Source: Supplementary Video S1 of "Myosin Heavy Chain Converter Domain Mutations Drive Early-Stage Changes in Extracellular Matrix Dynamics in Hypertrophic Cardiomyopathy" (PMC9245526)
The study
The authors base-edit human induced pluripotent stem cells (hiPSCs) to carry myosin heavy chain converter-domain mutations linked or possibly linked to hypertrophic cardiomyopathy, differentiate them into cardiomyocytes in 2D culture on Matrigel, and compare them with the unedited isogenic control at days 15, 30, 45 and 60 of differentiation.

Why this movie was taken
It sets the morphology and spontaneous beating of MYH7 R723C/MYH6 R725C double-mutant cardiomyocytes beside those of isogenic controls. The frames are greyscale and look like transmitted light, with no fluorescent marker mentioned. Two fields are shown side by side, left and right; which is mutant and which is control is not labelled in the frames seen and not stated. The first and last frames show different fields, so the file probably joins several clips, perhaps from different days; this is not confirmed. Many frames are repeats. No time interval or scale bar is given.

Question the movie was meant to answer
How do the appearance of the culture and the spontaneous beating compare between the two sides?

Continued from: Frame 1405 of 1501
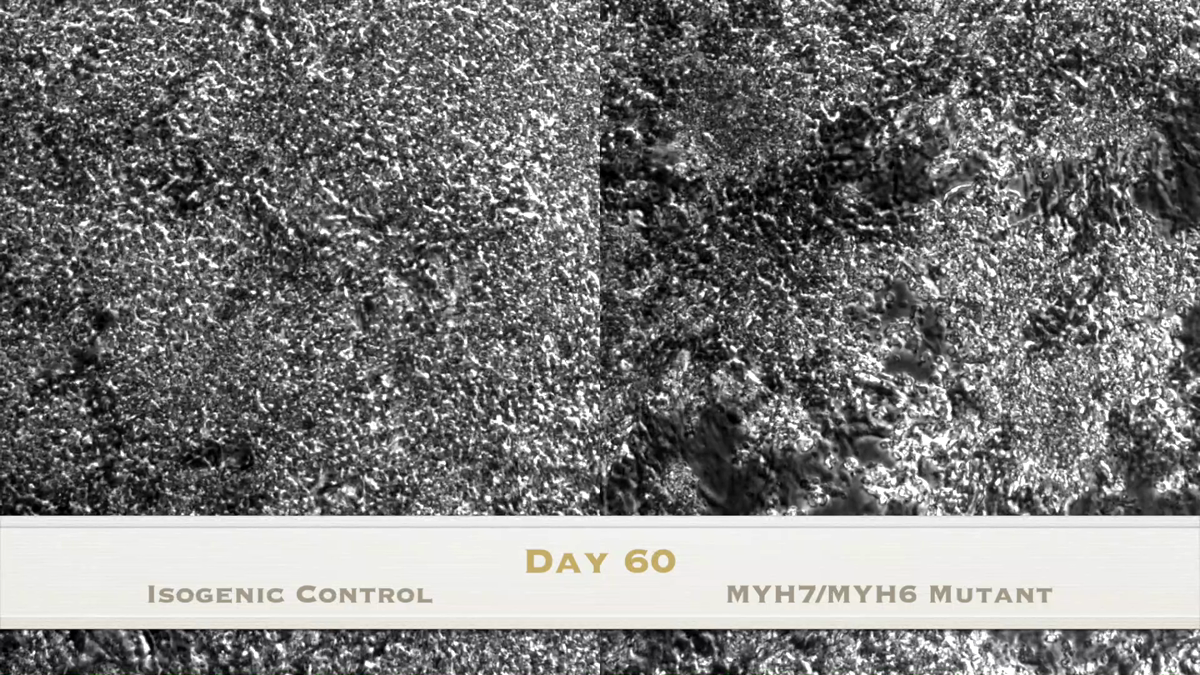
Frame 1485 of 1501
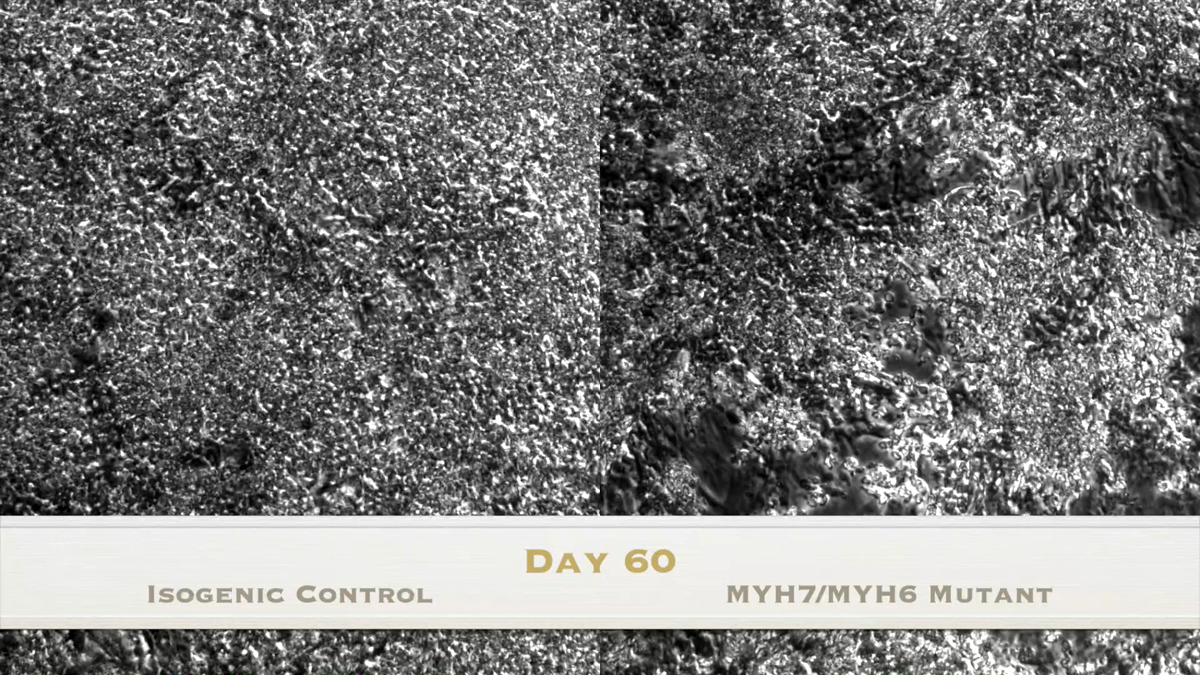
The day 60 cultures keep beating at their separate rates. The control makes three more beats, so the crease becoming more distinct and the pocket below it softening are real, part of a pull shared by most of the carpet and not one local twitch. Neighbouring cells move together and return, as expected of a gap-junction-coupled sheet held by Matrigel.

The mutant passes through little more than one of its longer cycles. Its dense tissue moves to one position, holds, and slides back more gradually, while the hollows and streaked patches keep their general outlines. The smaller mutant movement could reflect weaker shortening, fewer coupled muscle cells, or stiffer, thicker islands, so it does not establish weaker myosin. The mutant's interval, about twice the control's, stays the same as in the previous stretch. At this age the genotypes therefore differ both in the continuity of their layers and in the pace of their beats.

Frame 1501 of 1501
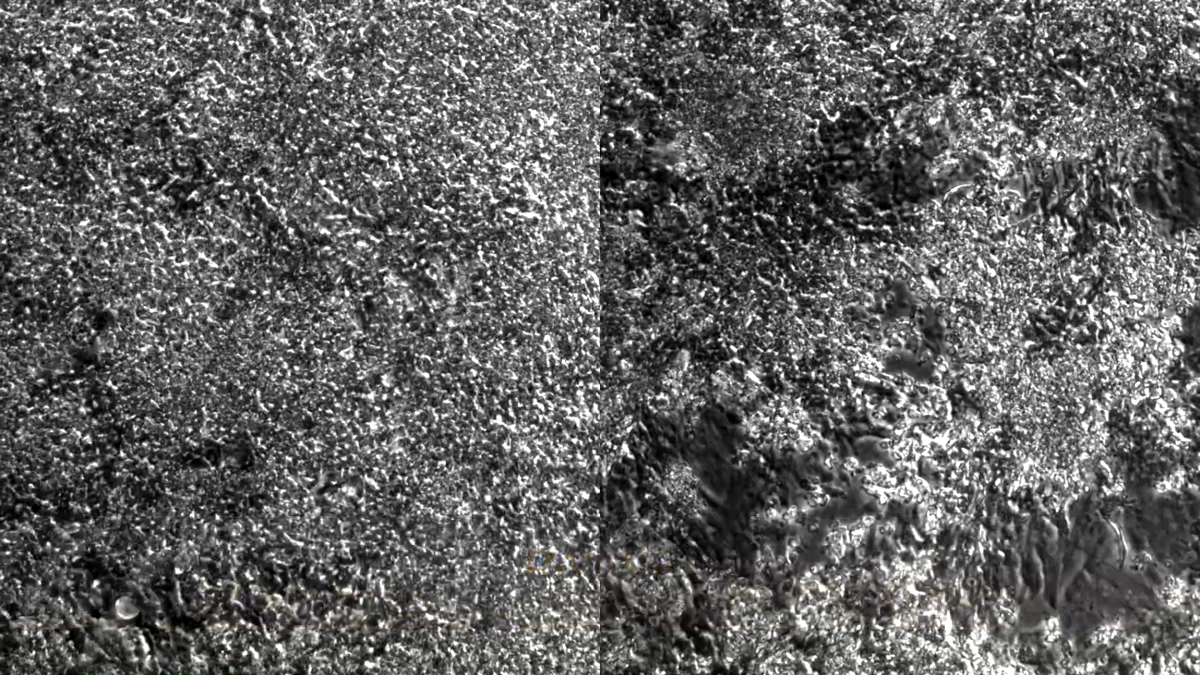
The day 60 cultures are still beating as the movie ends. The control carpet makes one more broad pull, peaking about three frames before the end, and has begun to return. The mutant makes the quick stroke of its slower cycle during the same interval.

As the label clears, more of each sheet is visible. The control carpet continues unbroken, with one smooth round body that is probably a dead cell or a bubble. The mutant has a further wide, thinly covered opening, crossed by tapering streaks that join its dense edges. Thin cells or matrix held taut between islands would look like this, as would elongated non-muscle cells.

Across the movie, the mutant layer is broken at days 30, 45 and 60 while the control stays closed, and the mutant beats at longer intervals at all five ages. Altered converter-domain force straining the sheet's attachments would fit the break-up, but cell loss or uneven differentiation remains possible. Rate could differ through pacemaker or conduction changes as well as myosin, and force is not measured.

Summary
These hiPSC-derived cultures contract spontaneously in every clip and on both sides: action potentials spread through gap junctions, calcium frees actin, and myosin's converter domain helps turn ATP use into a power stroke. Matrigel and neighbouring cells resist that pull and restore the sheet after each beat. The movie joins five clips, so changes between ages compare different fields rather than showing remodelling.

At day 8 (frames 1 to about 300), both layers are dense, but the mutant's has more openings and mounds; the control beats about every 19 frames and the mutant every 25. At day 15 (about 301–600), both layers are largely continuous and the intervals are longest, about 48 and 94 frames, with a large pull across the whole mutant field. At day 30 (about 601–900), the control is closed and beats every 40 frames, while the mutant forms thick islands joined by bridges and beats every 51. The mutant stays broken at day 45 (about 901–1200; intervals 28 and 37) and day 60 (about 1201–1501; 24 and 49), and the control stays closed. No opening visibly widened within a clip.

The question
Appearance differs: from day 30 the control is a closed carpet of small, grainy cells, whereas the mutant is thick tissue interrupted by hollows and thinly covered patches. Day 15 shows no such break-up, and day 8 only a less even mutant layer.

Beating also differs. The mutant's interval is longer at all five ages, about 1.3 times the control's at days 8, 30 and 45 and twice at days 15 and 60. Both rhythms are regular, and moving parts of each field share one rhythm. Excursion has no constant ranking: the mutant moves more at day 15, the control more at days 30 and 60. Without a clock I cannot give beats per minute, and displacement does not measure force. With one field per genotype and age, a link to genotype is suggested, not established. A later study of R723C/R725C double-mutant cells found only a non-significant trend to slower beating at days 30 and 45, and slower relaxation at day 20 but not later (PMC12734156).

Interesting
First, the mutant beats more slowly from day 8, before its layer breaks up. Altered pacemaking or a different cell mix could explain that as well as altered myosin. My confidence is high for the rates in these fields and low for the cause. Pacing both lines at one rate while measuring voltage, calcium and traction force would separate them.

Second, the mutant layer is continuous at day 15 but broken from day 30. A growing share of mutant beta-myosin straining the attachments would fit, as would altered matrix and cell adhesion, reported for these double mutants (PMC12734156). Epicardial-like cells can also gather cardiomyocytes into joined aggregates (PMC8370973). My confidence is moderate for the pattern and low for the cause. Following one marked field daily, with and without mavacamten, and staining for troponin, WT1 and cell death would test it.

Third, the day 30 mutant's islands beat together, so the break-up has not uncoupled them, probably because bridges conduct. By day 60 the mutant's tissue moves with a wider spread of timing than the control's, which could mean slower conduction or islands pulling on one another. Voltage imaging across the bridges, with connexin 43 staining, would tell.

